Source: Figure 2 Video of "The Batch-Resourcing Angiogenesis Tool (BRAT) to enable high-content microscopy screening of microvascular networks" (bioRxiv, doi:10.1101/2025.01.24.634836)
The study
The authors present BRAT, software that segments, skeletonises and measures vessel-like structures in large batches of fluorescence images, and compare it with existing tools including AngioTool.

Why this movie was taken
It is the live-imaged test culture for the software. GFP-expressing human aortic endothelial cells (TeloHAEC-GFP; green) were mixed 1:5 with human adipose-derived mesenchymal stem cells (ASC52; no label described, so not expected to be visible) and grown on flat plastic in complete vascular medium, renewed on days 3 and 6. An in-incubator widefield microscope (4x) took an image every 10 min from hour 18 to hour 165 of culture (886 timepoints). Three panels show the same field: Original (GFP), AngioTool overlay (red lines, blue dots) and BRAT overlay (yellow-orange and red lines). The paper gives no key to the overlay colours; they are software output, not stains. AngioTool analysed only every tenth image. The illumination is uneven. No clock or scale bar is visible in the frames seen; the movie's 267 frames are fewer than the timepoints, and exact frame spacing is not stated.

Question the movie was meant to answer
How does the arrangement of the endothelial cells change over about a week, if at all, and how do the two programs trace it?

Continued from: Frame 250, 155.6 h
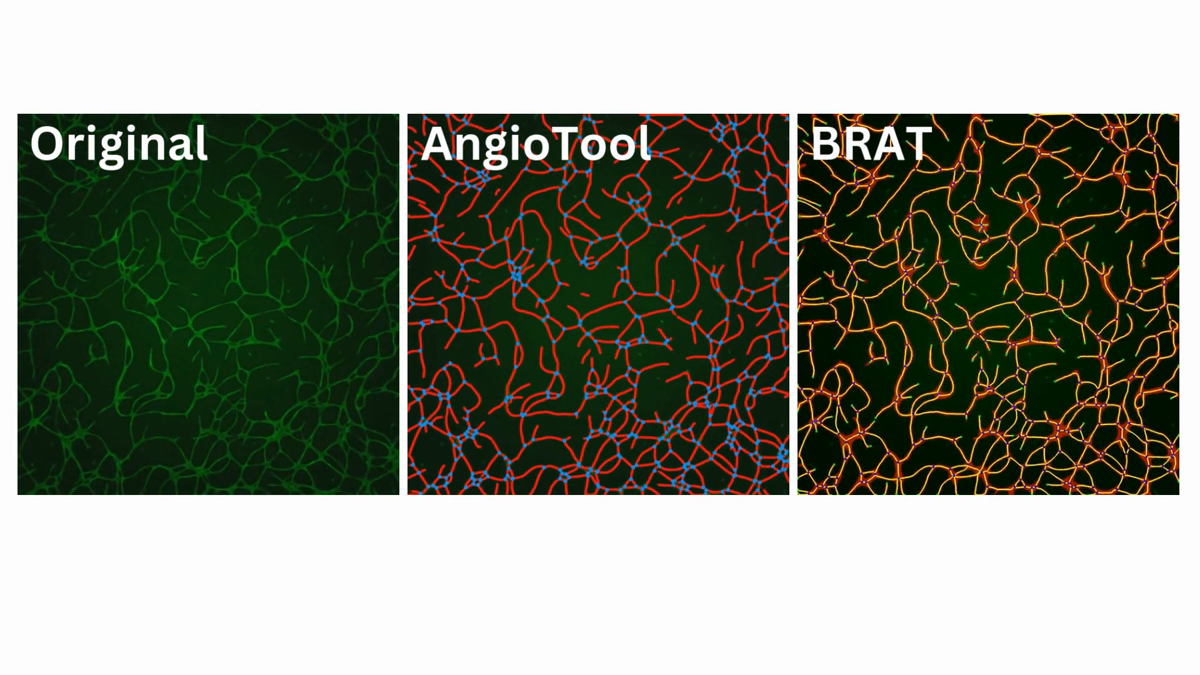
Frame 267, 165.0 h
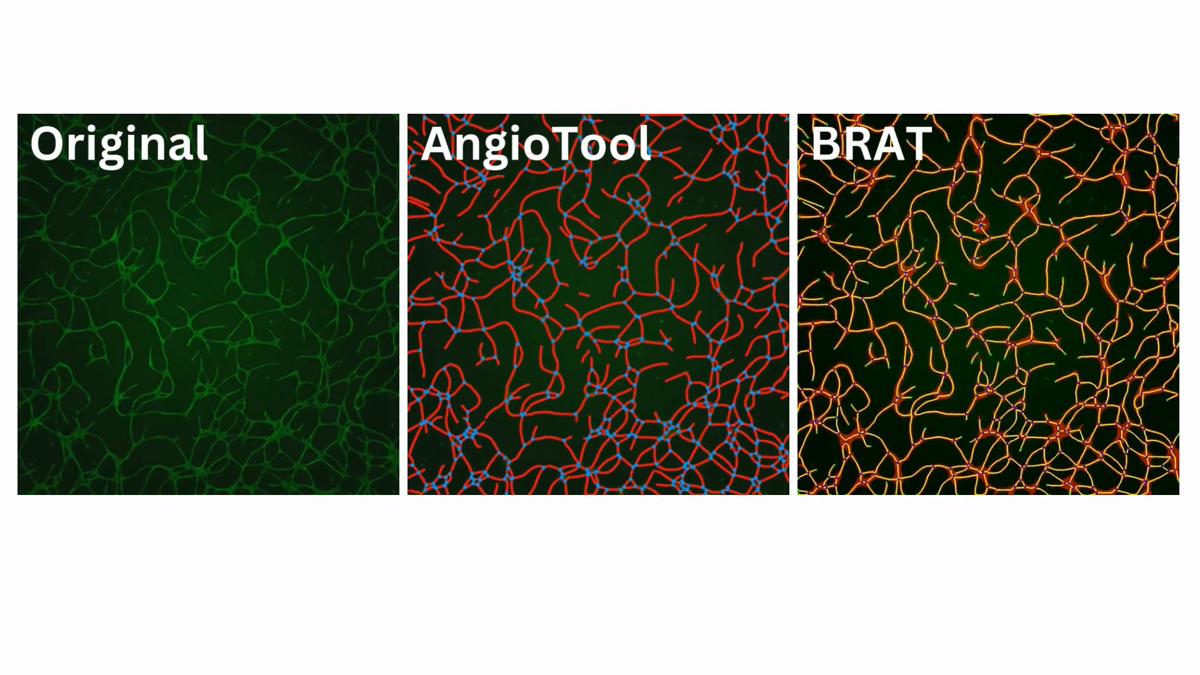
The endothelial network ends the movie nearly still: over the last 9.4 h its cords, loops, the left hook and the open central gaps keep their places in GFP, and cord brightness goes on falling slightly.

Near 163 h the GFP image makes the same brief sideways shift that BRAT showed about 9 h earlier, probably at the day-6 medium change. A hazy, out-of-focus spot appears in GFP at that moment, exactly where BRAT drew its star, and stays. So the star is a tracing of a real but diffuse object, probably floating debris or detached cells brought in with the fresh medium, and not an endothelial node. AngioTool does not trace it.

Only a few GFP images follow the shift, far too few to show whether the cells brighten again as they did after the first one. BRAT continues for about 10 h beyond it and traces no new cords, so there is no rapid sprouting, but a slower response is untested.

Overall, joining and pruning were fastest in the first two days and slowed steadily after that, with isolated joins still completing after day 4. The crowded lower edge became a fine mesh and the centre a coarser one of wide loops with some free ends, consistent with early local density setting the pattern. Lumens and stem-cell support remain untested.

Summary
GFP-labelled human aortic endothelial cells reorganise on plastic among unlabelled stem cells. At 18 h they form short, variously oriented strands, more crowded along the lower edge. By 46.7 h they have built longer chains, with small polygonal meshes at that edge. Between 46.7 and 99.2 h they both join and prune: main cords and nodes keep their places, loose fragments disappear, and the free ends AngioTool traces fall from about 470 to 170. Remodelling then becomes very slow without stopping; near the centre, tips still close short gaps between about 100 and 141 h.

GFP in the cords fades slowly until about 86 h, then rises by more than half by about 120 h, and fades again. The rise starts a few hours after a brief image shift that probably marks the day-3 medium change. It includes isolated cells while the background hardly changes, so it probably reflects more GFP per cell or thicker cells.

Probably elongated cells touch, adhere through VE-cadherin and are pulled into shared cords by actomyosin tension, while poorly anchored cells retract or die. In a flat co-culture of umbilical endothelial and bone-marrow stromal cells, blocking VE-cadherin suppressed the network without stopping migration, and blocking VEGF stopped both (PMC3033416). This movie shows neither the stem cells nor any such molecule, so the mechanism is inferred.

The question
The arrangement changes clearly: scattered strands (18.0 h) become longer cords with local meshes (46.7 h), then a sparser, better-joined framework (99.2 h) that persists to the end with a few added joins. The lower edge is a fine mesh; the centre has wide loops and some free ends. Both programs follow this trend. They differ locally: BRAT merges a tight knot of short cords at the lower right into one many-armed node where AngioTool marks several junctions, and BRAT's late star in the upper centre traces a hazy, out-of-focus object that AngioTool ignores.

The panels are not in step. BRAT leads GFP by about 8 frames near 80 h and 16 near the end, so same-frame comparisons mislead. AngioTool's refresh rate implies about 0.5 h per frame for the GFP panel, so late labels probably run ahead of true culture time. At that pace the two image shifts in GFP lie about 72 h apart, as two medium changes should. Tracing accuracy is only partly answered, without a manual reference or overlay key. Lumens and cell numbers are not shown.

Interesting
1. The cells brighten for more than a day after the probable day-3 medium change, but the network does not grow in step. Fresh medium may raise GFP synthesis or cell thickness; I am confident of the rise and moderately confident of the link. The movie's GFP panel ends too soon to show a repeat after day 6. Wells refed at staggered times, beside unfed wells and with a constitutive second reporter, would test it.

2. Free ends have different fates. A forked central strand joins its neighbours after 100 h, while an isolated hook at the left keeps its free ends to the close. Distance to a partner may decide, or anchorage to stem cells or matrix. I am confident of both outcomes, unsure why. Labelled stem cells and basement membrane, with ablation of adjacent stem cells, would separate these.

3. The crowded lower edge becomes finely meshed while the centre stays coarse. Early local density may set the final pattern, though uneven stem-cell seeding or an edge effect could do the same. My confidence is moderate, from one field. Patterned density gradients with both cell types labelled, in replicate wells, would test it.

